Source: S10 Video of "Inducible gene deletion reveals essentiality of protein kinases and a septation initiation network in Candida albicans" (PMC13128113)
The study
The authors remove selected, poorly characterised protein kinases from Candida albicans, either by inducible gene deletion or by auxin-induced protein degradation, and examine growth and cell form to get clues about what the kinases do.

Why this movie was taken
It follows living cells of a strain (wild-type SC5314 background) whose only copy of the kinase gene orf19.3456 is fused to an auxin-inducible degron (AID*). Cells grown in YPD liquid medium were put in a culture dish, covered with a YPD agar pad containing 1 µM of the auxin analogue 5-Ad-IAA, which triggers degradation of the tagged kinase, and kept at 30°C. Untagged control cells were filmed separately and are not shown here. Single panel, transmitted light (DIC), grey scale, no fluorescent marker. One image every 5 min for 24 h (289 frames); the clock at lower right runs from 00:00 to 24:00 (hours:minutes). No scale bar is visible in the frames seen.

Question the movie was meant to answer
How do growth and cell shape behave over time when this kinase is depleted?

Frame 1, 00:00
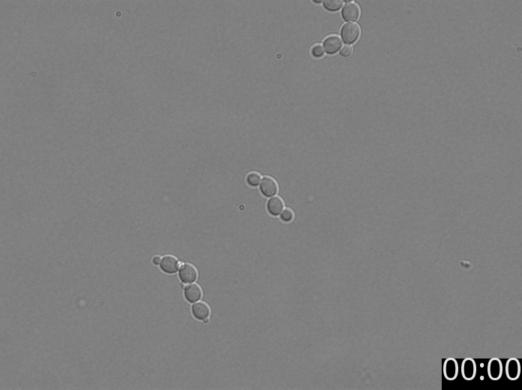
These are *Candida albicans* cells growing as budding yeast. Normally, Cdc42-directed actin and secretion build a bud at one site on the mother. Growth then spreads over the whole bud surface, making it round, before the nucleus divides, a septum closes the neck and wall-digesting enzymes free the daughter. Sustained secretion at the tip instead gives elongated pseudohyphal or hyphal cells. The experiment asks where the kinase orf19.3456 fits into this growth. With 5-Ad-IAA, the degron-tagged kinase should be bound by an introduced TIR1-type receptor, ubiquitinated and destroyed by the proteasome; without a fluorescent tag, its loss cannot be seen here.

At the start the cells look like actively cycling yeast: ovoid, smooth-walled, with no filaments. In the central group, two mothers joined end to end each carry a similar-sized bud at the far pole, suggesting sisters roughly in step. The lower chain of four has a small bud at one end, a barely emerged one at the other and faint beginnings of buds beside its inner junctions, so its four cells are roughly in step too, but earlier in the cycle. Cells remain joined in short chains, meaning separation lags behind budding. *C. albicans* often does this, and untagged cells given the inducer also stay attached in a separate control film, so I would not attribute it to kinase loss. The shape seen now was mostly built before the pad was applied.

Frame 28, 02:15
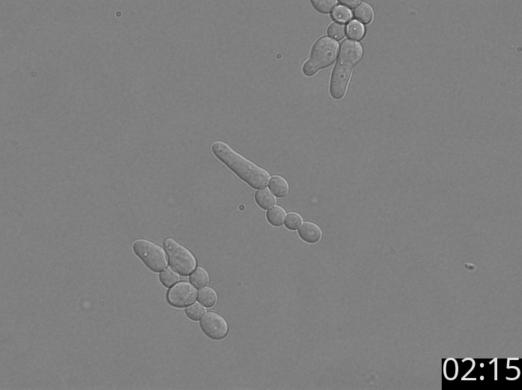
Growth now appears to be running ahead of division. Until about 00:45 the cells bud almost normally. The central group starts two further buds at about 00:50 and 01:00, one of them on an original bud that had stopped at yeast size, so at least one cell seems to complete another cycle. Most other buds keep adding wall and cytoplasm without visibly producing a new bud, while their mothers barely change size. One central bud, an apparent twin of the one that budded normally, instead becomes a long, tapering cell with no constriction along it. At the top, one bud already tapers by 01:15 and extends a blunt tube by 01:30. In the lower group the buds first swell beyond their mothers, and two then narrow at the tip by 02:15.

This suggests growth spread over the surface, then refocused at the tip, probably by Cdc42 and actin. In *C. albicans*, loss of the mitotic-exit kinase Cdc15 likewise makes large-budded cells swell and then send out filaments (PMC5995815); a stall elsewhere in the cycle could look similar. Untagged cells given the inducer keep making short, ovoid yeast over these two hours in a separate control film, so kinase loss is the likelier cause than the pad or the inducer. Nuclei and septa are not resolved, so the stage of any stall is open.

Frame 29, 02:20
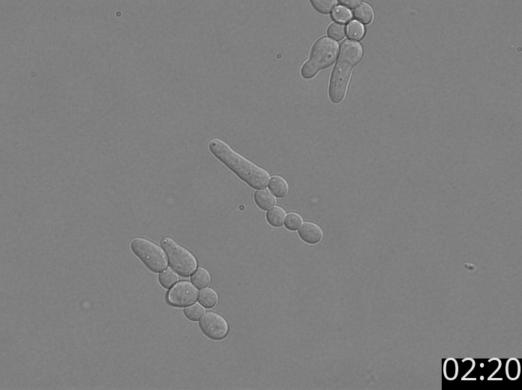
The elongated cells are probably still inserting membrane and wall at their tips. In these five minutes the two tubes at the top seem slightly longer, and the long central cell may be too, but the gain is close to what I can resolve. Their small, rounded mothers look the same, which fits growth being concentrated in the buds rather than shared across the chain.

I see no new bud, separation or lysis, so the mismatch between growth and division persists. Five minutes is too short to show that the cycle has stopped.

The lower group still contains two forms: two buds narrow toward their outer ends, while two others remain broadly ovoid. The ovoid cells may be earlier in the same response, still growing over their whole surface, or may respond differently to kinase depletion. Later frames can separate these by showing whether they too form a tip.

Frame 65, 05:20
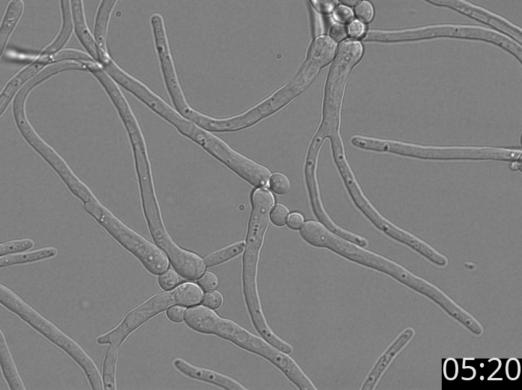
The buds have become committed to tip growth, and depletion has not stopped them making membrane and wall. By 02:50 both ovoid buds in the lower group are forming tips, so they were at an earlier stage of the same response. The younger central bud, begun about 01:00 between the two mothers, also swells and sends out a tube by about 03:05, so a bud started after the pad was applied responds in the same way. The long central filament speeds up about 2.5-fold in the first hour, then holds that rate, probably as secretion concentrates on a narrow tip.

Tip polarity is not always single. One upper tube forks by 03:05 and both branches persist; a lower one forks by 03:45, but one branch stalls, as if two Cdc42 sites compete.

No constrictions or rounded daughters appear, which fits growth without division, though nuclei and septa are unresolved. From 04:40 a new tube emerges from the swollen base of a lower-group filament, narrow from the start, so a cell can begin a second outgrowth without first making a round daughter. In a separate control film, untagged cells given the inducer are still clusters of ovoid yeast at 05:20, so a hyphal programme set off by the agar alone is unlikely.

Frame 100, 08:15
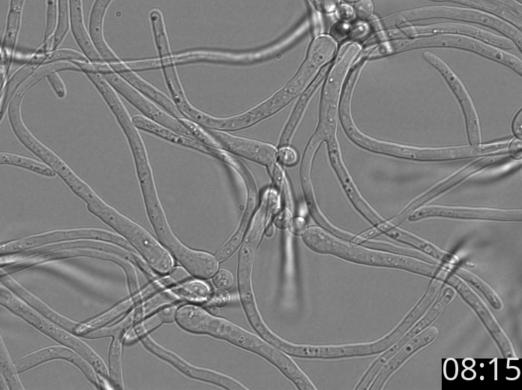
The cells are now setting up growth at many more sites as well as at their tips. After the first tube from a swollen base, further tubes emerge from other basal ends and mother-cell junctions by 05:50, and by 06:50 one sprouts from the side of an older filament. They are narrow from early on, with no visible rounded-bud stage, so probably Cdc42 and secretion are focused immediately.

Older tips differ. The lower central filament extends at a fairly constant rate before leaving focus, while the upper curved tube's tip makes no clear advance as an outgrowth lengthens near its base. Secretion may have been redirected there, though that tube's parent cell is uncertain.

The new sites weaken a single permanent block at one bud. The cycle might run on without division, or compartments might branch as in true hyphae; unresolved nuclei and septa leave both open. Two lower-group mothers turn granular by 07:15, perhaps vacuolating or ailing.

Correction: the lower fork's stalled branch apparently resumes by 06:20, so its site had not permanently lost.

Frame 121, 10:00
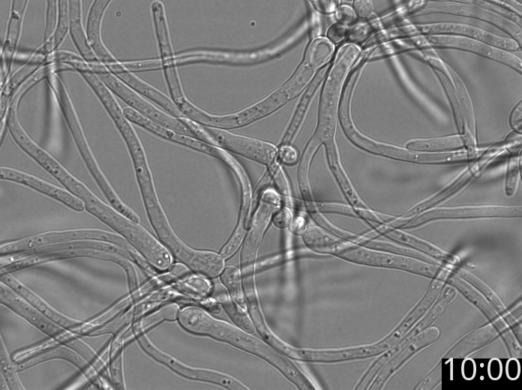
Dormant parts of the colony are being recruited back into growth. A rounded, granular mother in the lower group becomes elongated by 09:10 and carries a tapering tube by 10:00, so granularity did not mean death; its cytoplasm may have been vacuolated and later reactivated. A side branch also starts a short, blunt branch near its own base by about 09:10, and this lengthens steadily. Cdc42 and secretion can therefore still be set up at new sites.

Growth is uneven between tips. A filament in the upper left advances at a roughly constant rate, while two tips at the lower right hardly move. Secretory supply may be favouring some sites, though local obstruction or a paused compartment could also explain this. A rounded internal outline at the base of an upper tube is probably a vacuole, as in ageing hyphal compartments. No round daughters appear, but nuclei and septa remain unresolved.

Correction: at least one granular mother that I suggested might be ailing is able to grow.

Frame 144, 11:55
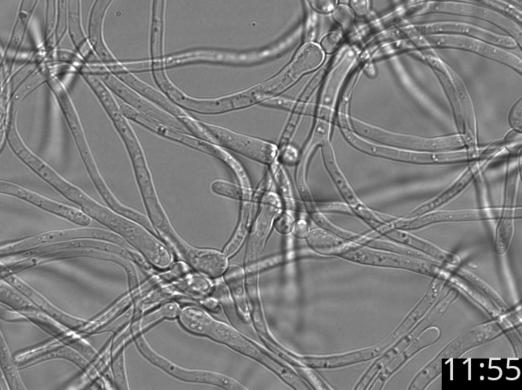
Some compartments are changing how tightly they focus growth while others extend steadily. On the right, one tip slows to about a fifth of its early rate between 10:35 and 11:15, and by 11:35 its end has widened into a granular club. It then recovers to nearly half its early rate by 11:55 although the end is still broad. This suggests that its Cdc42 and secretion zone relaxed and spread, then began supporting extension again, though turgor on a weak wall or a physical obstacle could do the same. Neighbouring tips contradict a colony-wide shortage: one passes it quickly, and a side branch lengthens almost steadily.

A central cell starts a blunt tube by about 10:20, but this nearly stops after 11:00. From about 11:15 the basal ends of an upper and a lower-group tube round into bulbs, perhaps through vacuole expansion or renewed isotropic growth. The two lower-right tips remain stalled, and rounded internal compartments in one suggest vacuolation.

Correction: the internal outline in the upper tube's base may have been the edge of this developing bulb, not simply a vacuole.

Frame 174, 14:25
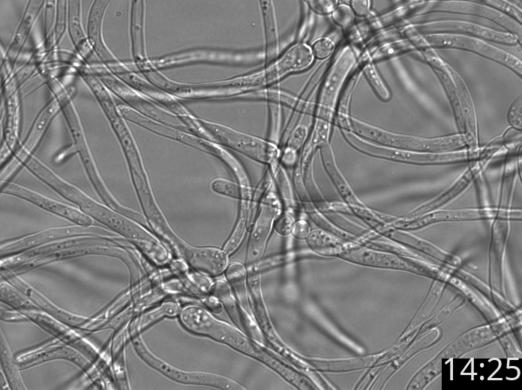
The colony keeps adding growing tips, so long depletion has not exhausted its ability to establish polarity. A tube leaving the central junction is visible by 12:20 and more than doubles its rate before passing out of view around 14:00, probably as more secretory vesicles are delivered to its tip. By 14:00 an older filament on the left also sprouts a narrow side branch, which lengthens out of focus by 14:25. Other filaments invade the open spaces at fairly steady rates.

The broadened tip on the right keeps advancing, at about two-thirds of its early rate, until it reaches the filaments below at about 12:45, so widening has not ended its extension. Elsewhere polarity does not guarantee sustained growth. A short upper tube extends until about 12:45 and then stalls; the central blunt tube and the lower-right club stay still. Local supply, a compartment's cycle state or obstruction could explain this. The upper basal bulb becomes more sharply rounded, and a swollen lower-group base acquires clear internal compartments, probably vacuoles. This could be ageing hyphal compartments storing volume, so it need not mean death.

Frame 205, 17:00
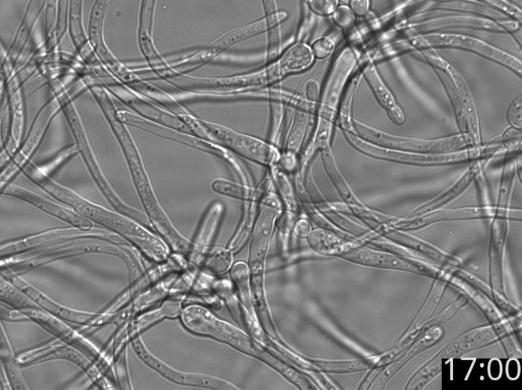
The colony's growth is still being switched on and off locally. A new tube rises from the lower-group junction by 15:40 and keeps lengthening, though more slowly by 17:00; part of that slowing could be growth out of the focal plane. Another filament advances across the top, so polarized secretion still works after 17 hours.

The short upper tube, still since 12:45, restarts by about 16:35. Its tip gains a rounded segment set off by a narrowing, more like a bud neck or pseudohyphal joint than the unconstricted walls seen so far. Perhaps Cdc42 and septins have reset there after a pause, but I cannot see a septum or nuclei.

Beside the central junction, a broad compartment has sent out a narrower tube by 15:40, which then barely lengthens. Stalled ends at left and lower right show clearer rounded internal compartments, probably vacuoles filling inactive cytoplasm.

Correction: the short upper tube's stall was a pause, not a permanent arrest.

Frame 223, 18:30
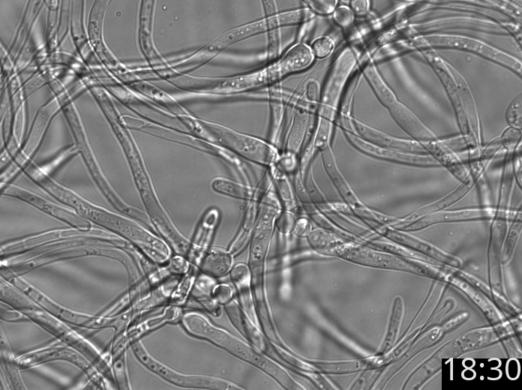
Depleted compartments are still restarting polarized growth, but part of the lower group abruptly loses turgor. That group's tube barely lengthens after 17:00. Within one five-minute step, 18:25 to 18:30, it narrows, its tip draws back and its contents become refractile. In the same step the swollen base beside it narrows and loses its clear compartments, and a filament running down and left from the group becomes refractile. Such sudden, simultaneous change fits wall failure or lysis across connected compartments; rapid cytoplasmic retraction is also possible. Some of the tube's contrast may come from it tilting into focus, because the group shifts at that moment.

Elsewhere, secretion works well. The short upper tube extends continuously past its narrowing, which persists with a broader segment beyond it, as in a pseudohyphal joint; no septum is resolved. At the lower right, a vacuolated, long-stalled end sends out a much narrower tube by 18:00, probably from a small new Cdc42 site, and another tube rises nearby. The tube descending from the central junction keeps lengthening out of focus.

Correction: vacuolation at that stalled lower-right end did not mean permanent inactivity.

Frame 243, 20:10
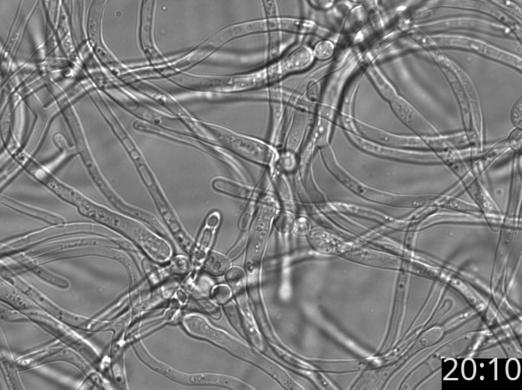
Volume loss is spreading in the lower group, while other tips keep growing. The tube that drew back earlier does not regrow, and its contents separate into rounded segments, so tilt alone cannot explain it. Between 19:10 and 19:15 a second cell follows: the filament running up and left fills with clear compartments in a row, probably vacuoles, as its own swollen base shrinks, and a neighbouring rounded compartment contracts. Two ends farther left also seem to draw back. Wall failure or lysis spreading through connected compartments could cause this, as could a brief osmotic change in the pad; DIC cannot establish death.

Polarized secretion continues elsewhere. The tube rising at lower right extends quickly, reaches the filaments above by about 19:20 and then bends. Another tip advances at lower left, and the tube beyond the persistent upper narrowing keeps lengthening. So there is no colony-wide failure of growth.

The tube descending from the central junction has now stalled, at least in its visible part.

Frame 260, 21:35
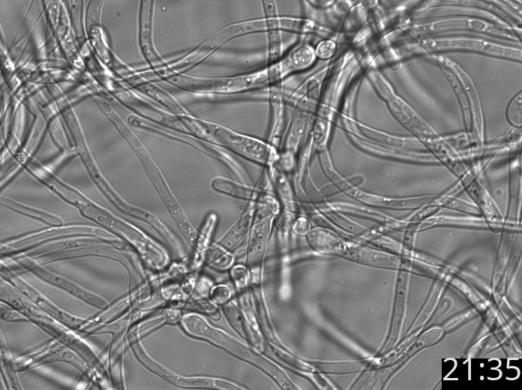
Volume loss is moving through more of the lower group while polarized growth persists elsewhere. A tube at that group's left draws back from 20:10 to 20:50, its contents broken into refractile rounded segments, and is lost from view by 21:05. The swollen end of the neighbouring filament then narrows. The filament running up and left loses its row of compartments and looks pale. In the tube that first drew back, the rounded compartments merge into a longer one, then give way to granular contents by 21:05 without regrowth. Vacuole fusion or rupture followed by cytoplasmic breakdown would explain this sequence, though death remains unproven.

Beside the central junction, a narrow tip emerges into view by 20:40 and extends almost steadily, and the lower-left tip keeps advancing. Secretion is therefore still directed to tips after 21 hours. The filament left of that junction gains rounded compartments, probably vacuoles, while keeping its width. The spread of shrinkage among neighbours favours local damage over a pad-wide osmotic change.

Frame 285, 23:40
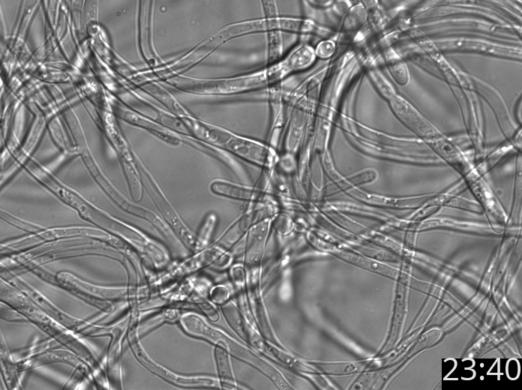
Volume loss now appears beside the central junction too, while new tips still form. Between 22:00 and 22:05 the swollen base there contracts, leaving refractile bodies in a smaller outline. In the same step the broad filament continuous with it loses its granular texture and turns smooth and pale along much of its visible length, and the rounded cell next to it shrinks. Loss of turgor this fast and this extensive fits wall or membrane failure, perhaps after weakening with age; lysis is not proven. The lower group's shrunken tube does not regrow.

Elsewhere, secretion still drives extension. A tube descends from the upper-left tangle and seems to speed up after 23:00, partly perhaps by entering focus, while a tip beside it also advances. A tube leaves or crosses the lower group and heads left fairly steadily after 23:00, so I cannot say whether a damaged compartment made it. The narrow tip beside the central junction stalls after about 22:40.

Correction: shrinkage is not confined to lower-group neighbours, so direct spread alone is a weaker explanation; independent failure of older compartments is also possible.

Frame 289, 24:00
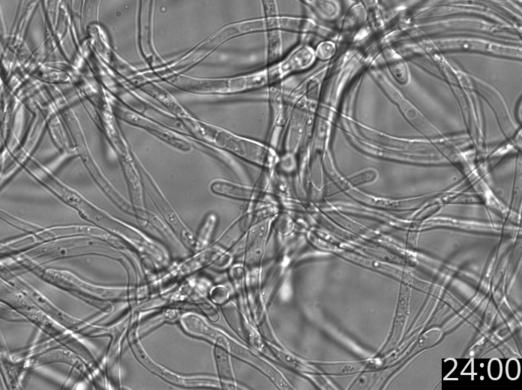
Turgor loss has now struck a filament that had looked intact, in the upper right and away from the earlier damage. Between 23:40 and 23:45 its granular cytoplasm turns pale and its width shrinks along most of the visible length, then little changes except for one rounded body, perhaps a vacuole remnant. The speed fits wall or membrane rupture, with the stretched wall recoiling, so lysis is likely here though not proven. Both sides of its persistent narrowing empty within the same five minutes, so any septum there probably did not isolate them.

Polarized secretion continues elsewhere: the two upper-left tips and the left-heading tube near the lower group still advance. After 24 hours of inducer, the colony is filamentous, with sporadic compartment failure rather than general growth arrest. Untagged cells given the inducer had instead covered their whole field as ovoid yeast by 10:00 in a separate control film, which ties the filaments to the tagged kinase. That film ends at 10 hours, so it cannot say whether the late failures come from kinase loss, age or crowding.

Correction: this appears to be the upper tube that restarted around 16:35, so failure is not limited to the oldest or long-stalled compartments.

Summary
*Candida albicans* makes each new cell by focusing Cdc42, actin and secretion at one site, and normally spreads growth over the bud before mitosis and septation. Here yeast-form cells budded almost normally until about 00:45, and the central group still started two buds by 01:00. Buds then kept enlarging while the mothers stayed small, and growth narrowed to the tips, in the upper group from 01:15–01:30 and in the last lower bud by 02:50. By 05:20 the buds were long tubes with broad bases and mostly no constrictions, and two had forked. From 04:40 new tubes arose from swollen bases, then from junctions and older filaments, and some rounded mothers resumed growth by 10:00. Later growth was uneven: tips stalled, restarted or broadened, probably reflecting local supply or cycle state, as clear compartments, probably vacuoles, accumulated. Some compartments then lost volume in abrupt five-minute steps: in the lower group (18:25–18:30, then 19:10–19:15), beside the central junction (22:00–22:05) and at the upper right (23:40–23:45). Other tips still advanced at 24:00, so the colony never stopped growing as a whole.

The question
Largely answered for growth and form. Under inducer, growth persists but cell form changes from budding yeast to branching filaments. Frames from 00:00 to 02:15 show the onset, 05:20 the established tubes, 14:25 the branched network, and 20:10 and 24:00 continued extension beside failed compartments. In the separate control film, untagged cells given the inducer keep budding as ovoid yeast and fill the field by 10:00, so neither agar nor inducer alone explains the filaments. In the deletion film, cells also swell and elongate, later than here, then form filaments, which points to loss of the kinase. The early mismatch, with buds enlarging without round daughters, suggests that the kinase normally helps cell-cycle progression or restrains polarized growth. Cells lacking the mitotic-exit kinase Cdc15 likewise swell as large-budded cells and then form filaments (PMC5995815). The movie cannot show kinase loss, nuclear division or septation, so no specific block is established. Late volume loss could equally reflect ageing or crowding, because the control film ends at 10 hours; granular debris around the deletion mutant's cells makes a contribution from kinase loss possible.

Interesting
1. Tips fork (03:05, 03:45), whereas *C. albicans* hyphae usually branch laterally. Tip polarity may split into two Cdc42 sites. I am confident of the forks, but unsure of the cause. Film a Cdc42-GTP reporter and Spitzenkörper marker with and without inducer.

2. A short upper tube stalls at about 12:45 and restarts by 16:35 with a lasting narrowing. It may have paused in the cycle and then reset its septins. The pause and narrowing are fairly clear, but the mechanism is a guess. Follow septin-GFP and histone-GFP; washing out the inducer would test whether kinase recovery changes the pauses.

3. That tube pales and narrows on both sides of the narrowing within five minutes (23:40–23:45), and the 18:25 and 22:00 events are just as sudden, suggesting rupture across connected compartments without an effective septal barrier. Volume loss is clear; lysis is likely but unproven. Use propidium iodide and calcofluor white, and test osmotic support with sorbitol alongside a 24-hour control.

